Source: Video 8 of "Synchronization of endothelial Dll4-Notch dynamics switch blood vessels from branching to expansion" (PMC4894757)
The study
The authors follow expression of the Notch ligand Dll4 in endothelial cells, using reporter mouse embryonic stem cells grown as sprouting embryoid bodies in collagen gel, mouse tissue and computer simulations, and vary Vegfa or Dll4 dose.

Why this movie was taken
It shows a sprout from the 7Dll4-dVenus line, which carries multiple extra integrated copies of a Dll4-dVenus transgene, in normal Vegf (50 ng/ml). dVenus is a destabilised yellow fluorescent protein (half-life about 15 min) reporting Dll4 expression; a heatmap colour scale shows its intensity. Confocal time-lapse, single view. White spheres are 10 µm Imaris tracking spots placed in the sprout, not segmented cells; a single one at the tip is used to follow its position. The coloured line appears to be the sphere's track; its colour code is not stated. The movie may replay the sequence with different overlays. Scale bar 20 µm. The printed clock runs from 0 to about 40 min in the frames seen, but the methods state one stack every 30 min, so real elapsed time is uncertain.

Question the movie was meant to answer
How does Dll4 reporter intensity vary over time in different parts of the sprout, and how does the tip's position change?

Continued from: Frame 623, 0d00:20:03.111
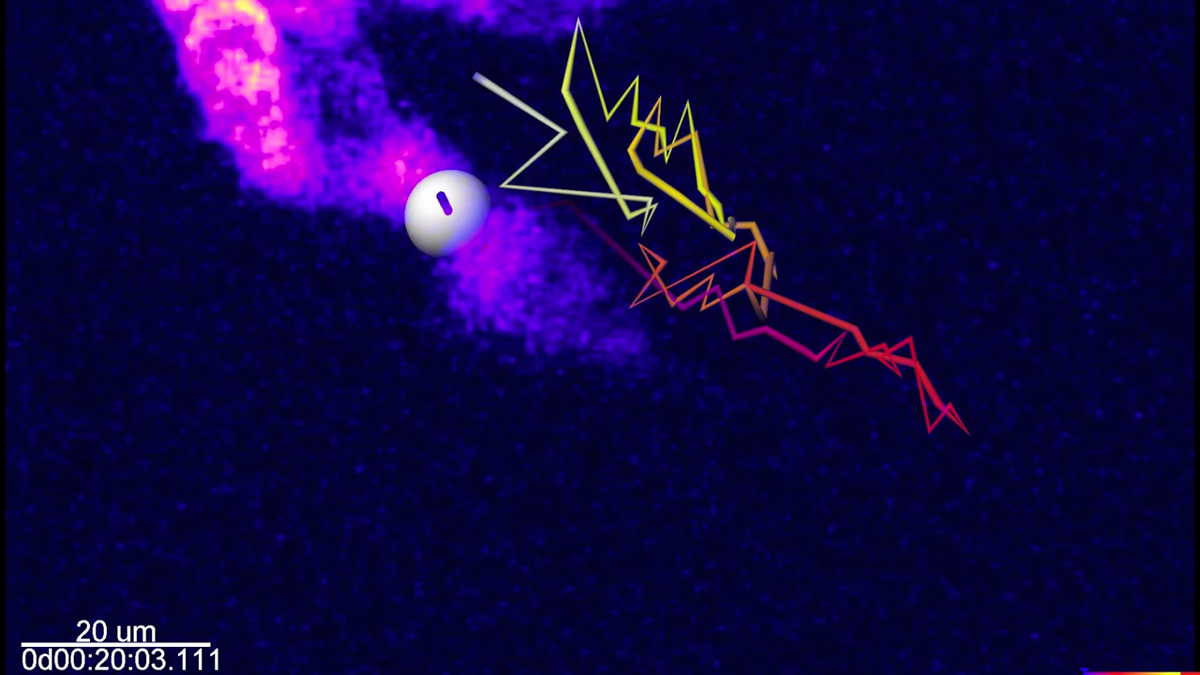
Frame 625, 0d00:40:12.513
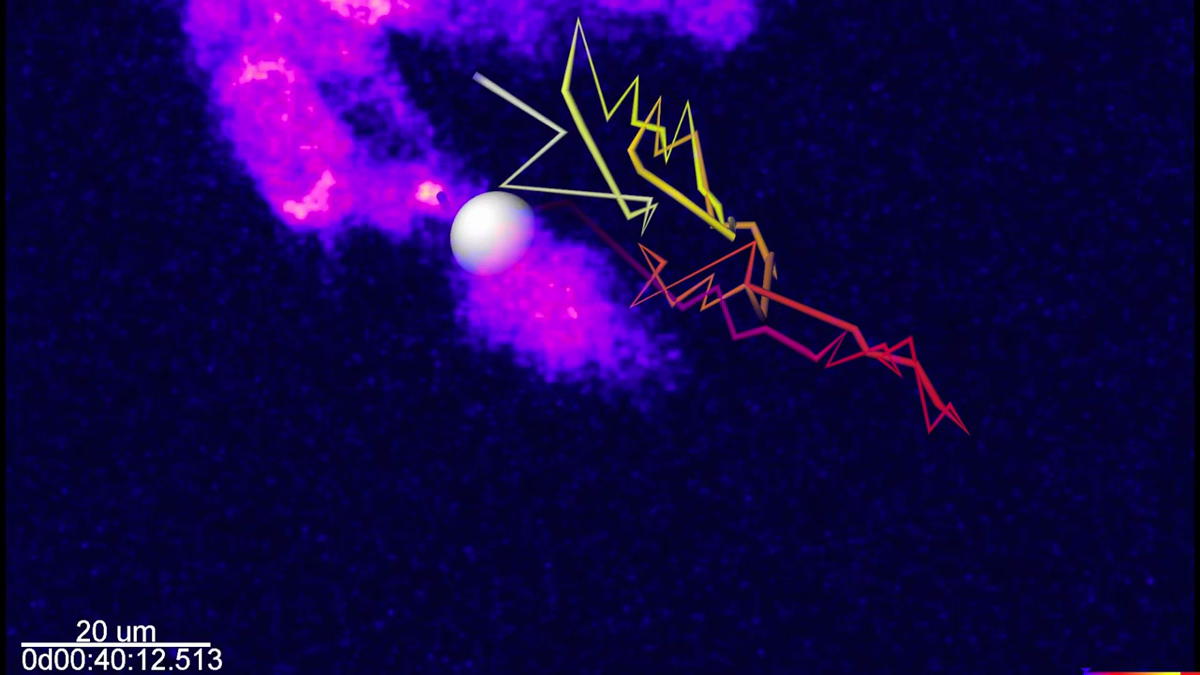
The sprout moves forward nearly as a whole while Dll4 signal recovers in its front. The visible edge and the tracking spot each advance only about 4-5 µm, so the spot still sits at the rear of the front mass. The stalk's lower edge shifts a similar distance, and the neighbouring tissue also extends in the same general direction. Some of this gain could therefore be shared displacement or gel drift rather than active tip migration.

The front changes from a faint, tapered process into a fuller, moderately expressing mass with a few stronger patches. Cytoplasm flowing into it, renewed Dll4 production or better focus could each contribute. The stalk stays strongly positive, with a compact, bright site just behind the spot, so front and stalk are now high together. This makes the apparent reversal at 0:20 less convincing as Notch feedback; spreading or focus probably explains more of that brief dimming.

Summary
Vegf raises Dll4 in endothelial cells; Dll4 activates Notch in neighbours, lowering their Vegf responsiveness. Extra transgene copies probably strengthen this feedback here, but Notch wasn't measured. Short-lived dVenus reports recent Dll4 expression.

The sprout starts (0:00) with a crescent of strong Dll4 in its rounded end. By 5:42 its tip has advanced about 55 µm: weakly expressing processes reach ahead, then the body fills in behind. The front slows as the rear catches up, is furthest at 7:23 (about 60 µm), then retreats roughly 27 µm by 9:24, mostly while strongly expressing, as one Dll4-positive limb separates from it. It then remodels, splits into strands (12:45-13:46), folds back by 14:46, re-extends about 20 µm by 16:07 and draws back again. Dll4 in the front is often high from 4:42 to 9:24, but low to moderate after about 10:24. By 22:50 the visible edge is back within about 3 µm of its start along the growth axis. The restarts are replays, not new growth. Printed stamps step by about 20.15 minutes with slight jitter, as acquisition times would, though this disagrees with the stated 30.

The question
The movie answers partly. Dll4 intensity fluctuates in both front and rear, without a fixed tip-high pattern. Front and stalk are opposed at 0:00-0:20, 1:00-1:20 and 8:43, but high together at 5:22, and across the whole sequence their levels show no consistent relation. The tip advances to 7:23, retreats by 9:24, then alternates between holding, extending and withdrawing, with almost no net gain. The intensity of the front does not predict the tip's next step: weak processes extend by 2:41, and a strong front retreats at 9:04. Cell-by-cell timing remains unresolved without membrane or nuclear markers; depth, thickness and sampling also affect intensity. The spots often lie behind the visible tip, so their tracks underreport protrusion. Other movies of the study, in the same Vegf, differ: a 3-copy sprout's tip spot advances over 100 µm before a late reversal, and two other 7-copy sprouts end beyond their starting points. The full return is thus not fixed for this line.

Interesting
1. Weakly Dll4-expressing processes lead, and the body follows (2:41, 3:01-4:01). Protrusion may be uncoupled from ligand level, with traction pulling the body in. The sequence is fairly certain, but thinness could explain weak signal. Test with a constitutive membrane reporter for ratio imaging, plus traction microscopy.

2. A very strong Dll4 site moves backward out of the front with a limb that breaks away (7:23-8:23), just before and during the retreat of the front and two spots nearly as a unit (to 9:04). Losing a Dll4-positive cell may weaken the sprout's hold, or stalk tension may cause both. The movement is clear, its cause a guess. Test with mosaic membrane labels, laser-cutting the stalk, inhibiting myosin and embedding beads to measure gel drift.

3. The two foremost spots swap order as the leading flank changes: the second is ahead by about 18 µm at 20:29, and the original leads again by 21:29. The spot order is clear; that it is one cell overtaking another is only moderately likely, and a role for Dll4-Notch is a guess, since both columns express the reporter. Test with mosaic nuclear labels, a live Notch reporter and imaging every 5 minutes, with and without Notch inhibition.

